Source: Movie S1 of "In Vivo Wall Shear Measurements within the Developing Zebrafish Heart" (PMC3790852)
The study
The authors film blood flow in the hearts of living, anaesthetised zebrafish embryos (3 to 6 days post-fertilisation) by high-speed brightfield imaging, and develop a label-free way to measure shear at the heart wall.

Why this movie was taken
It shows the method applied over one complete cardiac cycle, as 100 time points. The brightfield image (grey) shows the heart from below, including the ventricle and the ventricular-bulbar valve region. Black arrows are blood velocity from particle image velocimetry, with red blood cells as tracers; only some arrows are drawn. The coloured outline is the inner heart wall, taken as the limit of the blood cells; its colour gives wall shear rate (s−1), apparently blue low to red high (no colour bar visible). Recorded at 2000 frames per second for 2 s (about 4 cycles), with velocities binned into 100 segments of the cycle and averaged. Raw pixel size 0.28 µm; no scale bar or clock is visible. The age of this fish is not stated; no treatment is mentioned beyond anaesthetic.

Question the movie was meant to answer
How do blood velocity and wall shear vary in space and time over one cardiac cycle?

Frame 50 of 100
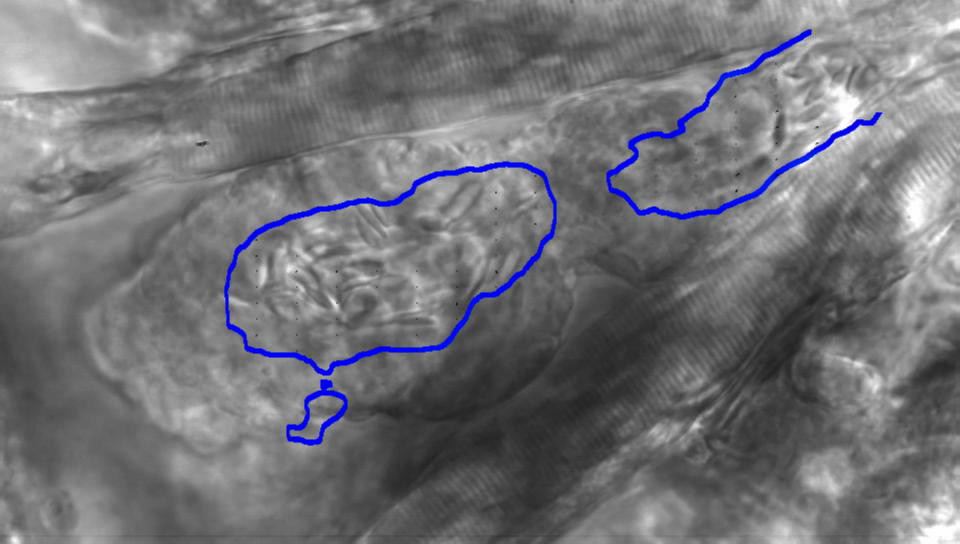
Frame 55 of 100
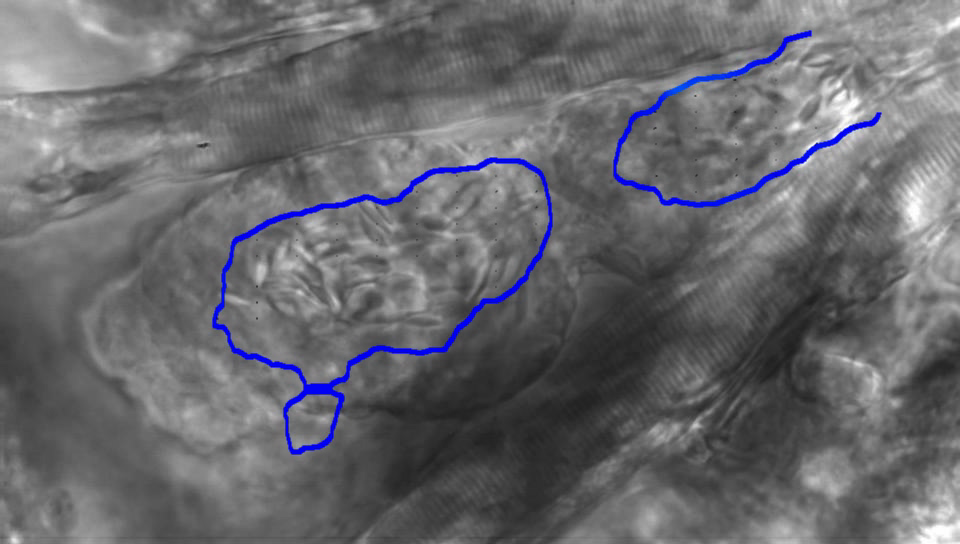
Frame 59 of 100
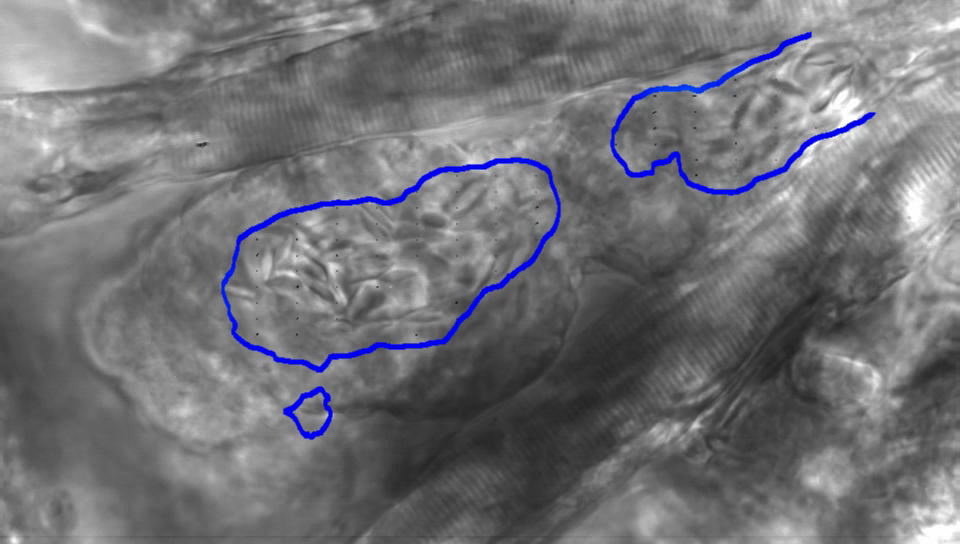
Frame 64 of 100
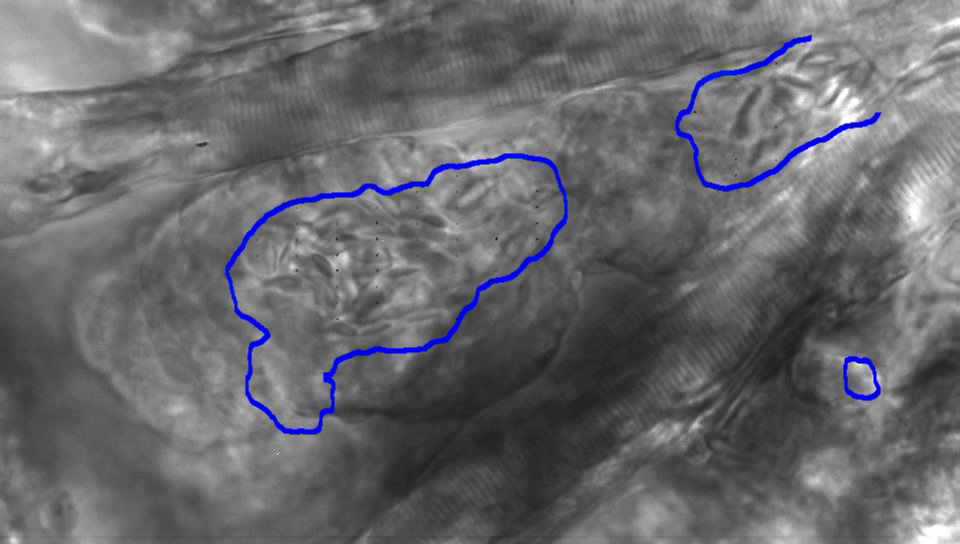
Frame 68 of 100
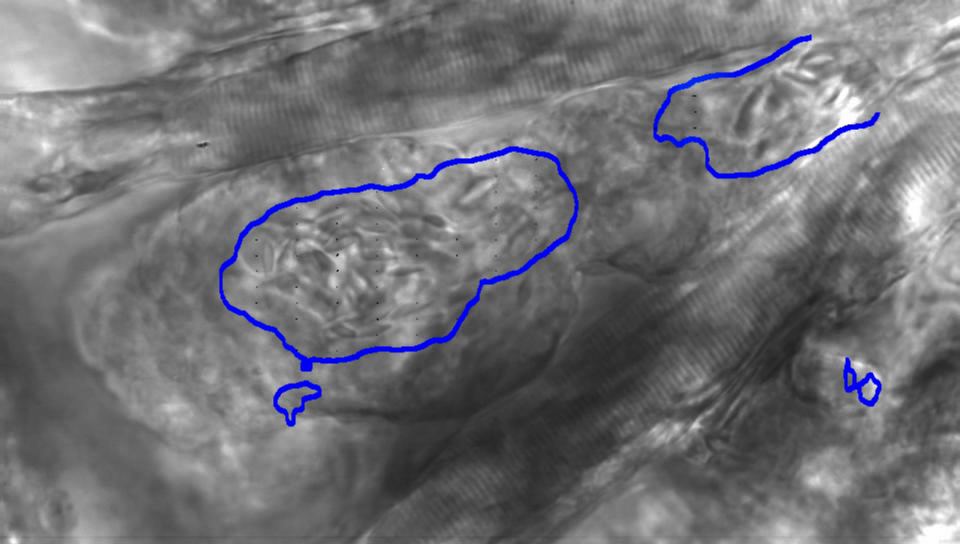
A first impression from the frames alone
The flickering side pocket may mark the hidden atrial inlet. Seen: a pocket appears beside the ventricle soon after outlet closure (about frame 46) and comes and goes through relaxation. It returns as a box-like bulge at frames 77 and 85, at nearly the same axial position where filling blood diverges toward apex and outlet. A pair of small ridges flanking a shallow bulge occupies about that position at frames 94-100 and again at frames 1-9, across the cycle seam, then smooths away by frame 13. The earlier notes mostly treated this as outline flicker. Known: the atrium fills the ventricle through an atrioventricular orifice, which is not identified here. Inference: the recurring place, the onset in early diastole and the match with the divergence zone suggest a fixed structure, either the edge of the atrioventricular canal or its leaflets, or a large intertrabecular recess. The outline algorithm could then be picking up slow, partly out-of-focus inflow well before the main burst.

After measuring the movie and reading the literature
Ventricle's flickering side pocket is probably outline error
In one larval zebrafish heart, a side pocket in the computer-drawn outline of the ventricle mostly lies over wall-like tissue, and incoming blood spreads from mid-chamber towards it, so it is more likely an outline error than the opening from the atrium, though what triggers it is untested.

Tests that could not be run come first: separate heartbeats, the filtered frames behind the outline, and imaging in depth are unavailable. What draws the pocket is therefore untested, and this is one fish and one averaged cycle.

As the ventricle relaxes, its computed outline gains a side pocket. The first reader asked whether it marks the inlet from the atrium. The pocket is real as an outline: it is drawn in 38 of 44 frames (46-89), 37 at the same site, varying greatly in size but without a break from 46 to 77. Box forms at 77 and 85, and a shallow bulge at 94-100 and 1-5, are also there.

The inlet reading is not supported. During filling, two methods place the source of spreading blood in mid-lumen, one putting it about 25 um from the pocket. In all 11 frames from 79 to 89 the flow at the near margin points towards the pocket. The methods disagree on position along the axis, so the claimed axial match is loose, although the authors' arrows do reverse near that level. The paper states that filling is largely out of plane, and a canal above or below focus is not excluded.

The likelier reading is an outline error over wall-like tissue, about 70%. The outline thresholds local contrast in a 64-pixel window. The pocket's floor reaches the level of a sharp wall fold in 32 of 38 frames. In frames 67-77, when lumen cells visibly move, the pocket's texture is the steadier in 11 of 11 frames (0.973 against 0.725). Similar contours appear off the heart in up to 26 frames. Figure 1, apparently this heart, shows a trace of the fold after filtering.

Several results count against this. The pocket persists while the wall is still and is missing at 84 and 86-89 while the wall is moving, so wall motion alone does not explain it. Six frames fall short of the fold. In 46-66 lumen and pocket are almost equally still, leaving that test without power. Wall-like texture is also there in frames without the pocket (6 of 6). My contrast map did not reproduce the mask.

A small recess between trabeculae with slow cells remains possible, about 20%. Pocket and late bulge are not fixed to one place in the wall: the fold moves some 38 px between them, and the bulge floor lies 34-46 px inside it. The late bulge alone could be relief or error.

Figure 4c,d already draws the pocket without comment, and the authors say the automatic outline is imperfect. I score it as a probable artefact.

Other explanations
1. Small recess between trabeculae, or slow or trapped cells at the flank: about 20% for the pocket. For: consistent site and nearly unbroken presence in 46-77; onset as the ventricle relaxes; one high-contrast speck at this flank in filtered Figure 1b; flank bulges in hand masks of about five of the other fish (Figure 6 h,j,l,n,p; my reading). Against: 11 of 11 frames in 67-77 show steady texture; pocket and late bulge lie at different depths from the fold. Very slow or out-of-focus cells would escape my test. For the late bulge alone, relief and mask error cannot be told apart.

2. Edge or leaflets of the atrioventricular canal (original idea): about 5%. For: the authors' axial vectors reverse near the pocket's level (Figure 4d). Against: the source is mid-lumen by both methods; 11 of 11 frames of margin flow point towards the pocket. A canal out of the focal plane, whose edge projects onto this flank, is not excluded.

3. Contrast noise in a quiet phase with no anatomy behind it: about 5%. For: off-heart blobs, the nearer-outlet one present in 63-81, overlap in time. Against: 37 of 38 at one site.

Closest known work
Nearest opened: PMC3790852 (source). Same: the pocket is drawn, out-of-plane filling is stated, and limits of the automatic mask are stated. Left over: only that this pocket overlies wall-like tissue and that filling flow points towards it, a note on one outline and not a biological finding.
PMC8284633 (passages opened): volumetric imaging of blood cells from atrioventricular canal to outflow tract at 3-5 dpf. Same filling route; no pocket in passages read.
PMC11346936 (passages opened): medaka flow imaging, out-of-plane vectors more numerous at the canal in some orientations. Same projection problem; other species.
PMC9203006 (passages opened): simulated flow in zebrafish intertrabecular spaces; bears on the recess rival.
PMC5679653 and PMC6463151: abstract openings only. The group's earlier phase-filtering paper (reference 11) was not found.

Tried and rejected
Brightness search for a hidden atrium: defeated by lamp flicker of about 5%. High-pass contrast map: did not reproduce the mask (pocket 5.0 when drawn, 4.4 in frames 36-45, 5.2 in 14-34), and rings in it are contour ink. Filled-area totals in a check miss the lumen in most frames before 43 because the outline is open; only isolated blobs were used. In-lumen correlation during filling is low (median 0.45), so the source position is approximate. My first draft called the pocket strongly flickering; the count (38 of 44 frames, 5 switches) corrected this to varying size, and I lowered the artefact probability from 85% to 70%.

